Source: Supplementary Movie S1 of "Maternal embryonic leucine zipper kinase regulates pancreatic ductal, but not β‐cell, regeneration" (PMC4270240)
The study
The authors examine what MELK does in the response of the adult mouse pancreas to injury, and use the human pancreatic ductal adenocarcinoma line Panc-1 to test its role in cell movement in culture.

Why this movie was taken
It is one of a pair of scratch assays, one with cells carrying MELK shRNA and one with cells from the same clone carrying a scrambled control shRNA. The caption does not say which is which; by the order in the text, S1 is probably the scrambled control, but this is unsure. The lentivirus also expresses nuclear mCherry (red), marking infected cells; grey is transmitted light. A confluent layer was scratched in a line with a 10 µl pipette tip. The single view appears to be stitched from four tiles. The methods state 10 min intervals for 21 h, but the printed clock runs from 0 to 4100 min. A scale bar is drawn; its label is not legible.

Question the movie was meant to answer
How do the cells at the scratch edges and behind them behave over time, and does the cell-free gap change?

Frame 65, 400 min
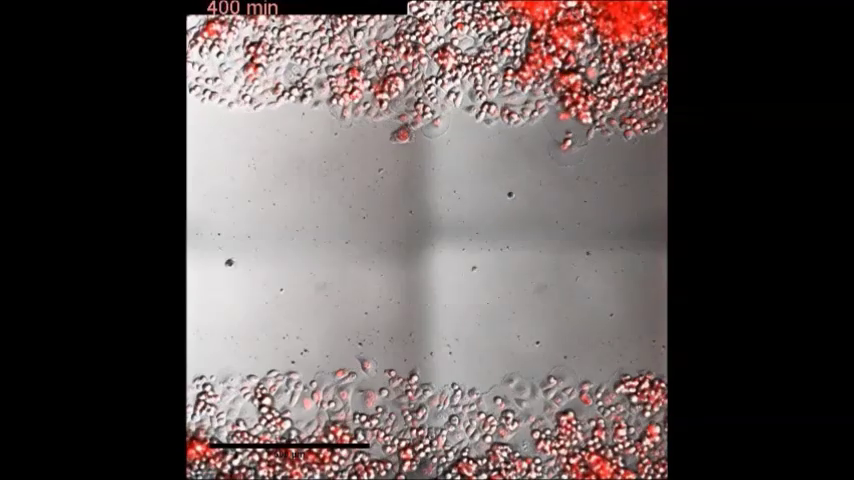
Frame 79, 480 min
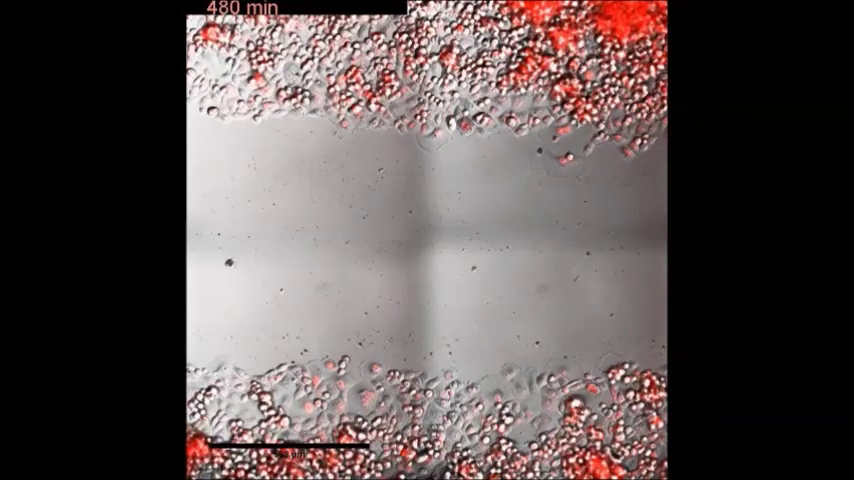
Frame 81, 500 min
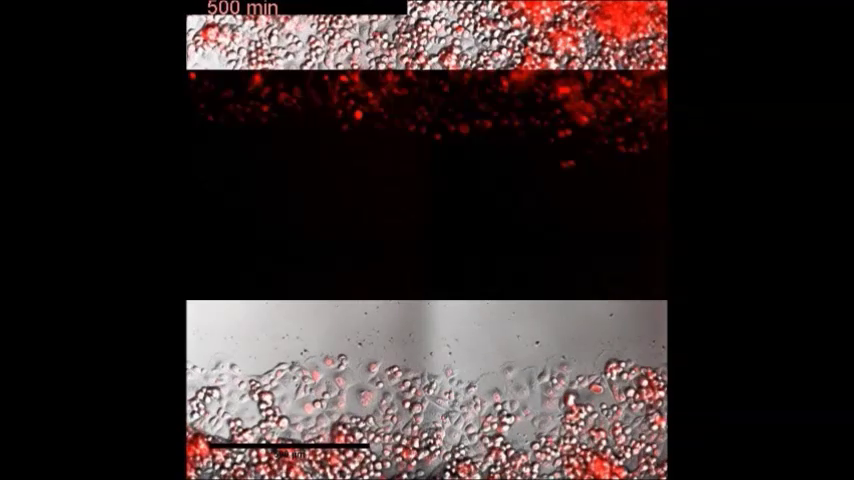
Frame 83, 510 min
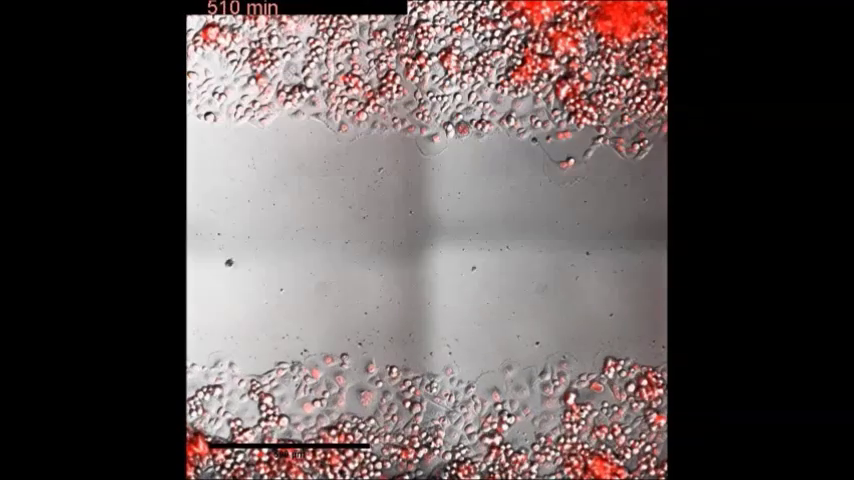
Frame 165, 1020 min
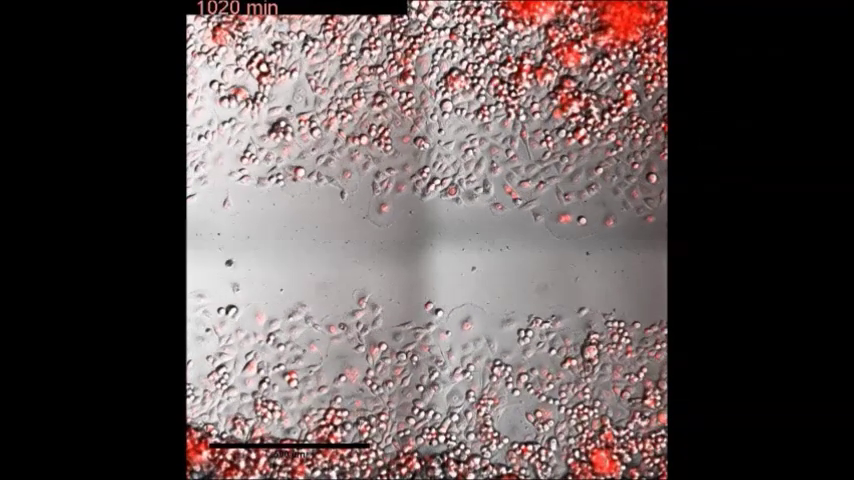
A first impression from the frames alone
Small cells may be carried as passengers on one giant leader's lamella. Seen: a small mCherry-positive pair, one cell round and refractile, sits near the tip of a wide thin veil and keeps pace with it from about 350 to 820 min. A brighter pair follows behind, enclosed by the same side margins. After about 930 min the small cells separate and one drifts sideways, while an arc of lamella persists ahead of the bright pair. Inference: the apparent tip cells were not the motor. A large, possibly binucleate cell may have carried weakly spread cells into the gap. If so, counting the most advanced nucleus as the leader would misassign leadership, and non-migrating cells could disperse by riding.

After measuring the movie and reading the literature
Front cell drives itself; round neighbour may ride
In one spot of a closing scratch of pancreatic cancer cells, the foremost flat cell appears to steer with its own thin skirt of membrane and not to be carried by the bigger cell behind, while a round, unspread cell touching it keeps pace for hours and may be towed, which the movie cannot prove.

What cannot be tested comes first: the movie has no membrane label, depth or perturbation, so who owns a lamella and who exerts force are inferred, from one trio of cells.

The first reader proposed that one giant rear cell carried a small pair ahead of it. The movement is real. Over about 400 min the flat tip cell, the round cell touching it and the rear nucleus advanced 70, 71 and 68 px, over still debris.

The proposed owner of the veil is probably wrong. There are two edges: an arc ahead of the tip nucleus, and a concave edge joining the sheet to the tip cell's body. The arc spreads to the right first, and the tip then turns about 30 px that way in frames 119-145, while the rear nucleus moves 0.4 px sideways. Later each flat cell has its own arc. Three other fan lamellae in this movie, counted by eye, surround a single red nucleus. In this one case, counting the tip nucleus as leader looks right.

The passenger idea survives, weakly, for the round cell. It stayed round for about 12 h and then spread, so it was alive. My first correlations were inflated by uneven frame spacing. Corrected, its steps match the tip at 0.68 and then 0.76, and 0 of 26 unlinked front nuclei match the tip that well. But in the second window it matches the rear nearly as well (0.63), and tip and rear also match (0.51), so the three may be coupled. When the tip turned, its body drew out towards the round cell; on separation the round cell went back while the tip went on. That favours a tether to the tip. A second round body in the rear cell's area was left in place, so 1 of 2 tracked bodies kept pace.

In S2, 1 of 2 isolated round cells followed stayed near a leader (corrected correlation 0.86); the other also moved and reached 0.42. A survey for more cases failed technically, and round cells within the front seem to advance anyway. I put towing at 0.5.

The source paper discusses lamellipodia and leading cells but, in the text read and Fig. 6, not this. Poorly attached cells linked to leaders are known in keratocyte sheets (PMC8918985), and help from strong migrators in spheroids. What is left is a small new case. Two-colour membranes and cutting the tip-round contact would settle it.

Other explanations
1) One giant rear cell owns the veil and carries the pair (first reader). For: larger two-lobed nucleus; constant distance; step correlations with the rear of 0.51 (tip) and 0.63 (round) in frames 83-117, above all 26 unlinked nuclei tested against the tip; forward movement of the round cell beside the rear in frames 147-175. Against: two edges; the arc and tip turn while the rear does not; a dropped body in its area was not carried. Probability 0.08 for the whole claim; help from the rear in moving the round cell, 0.25. 2) Round cell crawls by itself near the leader. For: S2 round cells move, and one red-tinted S2 cell alternates between round and spread. Against: step match, change of direction on separation. Probability 0.3. 3) Round cell is the tip's sister on a lasting bridge (a form of towing): no division was seen in frames 1-53, but crowding hides it. Probability 0.1. 4) The rear and tip pull or push on each other. Their corrected correlation, 0.23 then 0.51, allows this. Cause untested. 5) Drift or a dead floating cell: excluded by still debris and later spreading.

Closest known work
Nearest: PMC8918985 (passages read): fish keratocyte sheets contain 'non-sticky' cells lacking substrate adhesion that bridge leaders to far followers. Same: poorly attached cells linked to a leader. Differs: within a sheet; left as new here is one round carcinoma cell keeping pace at a scratch tip and later spreading in the gap. PMC10468890 (passages read): weakly migratory breast cancer cells go farther behind highly migratory leaders in mixed spheroids; sorted populations, 3D collagen. PMC6110746 (passages read): followers pull on future leaders, relevant to rear-tip coupling. PMC13722954 (passages read): fibroblasts bound to pancreatic cancer cells guide invasion; heterotypic. PMC10690954, PMC7281339 (passages read): PANC-1 spreading and migration modes, no passengers in the passages read.

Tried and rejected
The first edge trace locked on to the nucleus border; the second follows the arc in most frames but not its whole right margin, so the arc's shift rests on readings by eye. The uncorrected correlations of checks are replaced by those of a check, which remove the uneven frame spacing. The survey of round cells near the fronts was rejected: template tracks jump between cells, the partner finder takes neighbours as partners, in S2 only 4 of 32 detections could be tracked, and the known S2 rider was not among them; it gives no rate. The isolated S2 round cell, meant as a still control, was not still. After frame 185 the round cell's tracked point may include neighbours. Literature searches for piggyback, hitchhiking, towing and sister tethers gave no closer match.

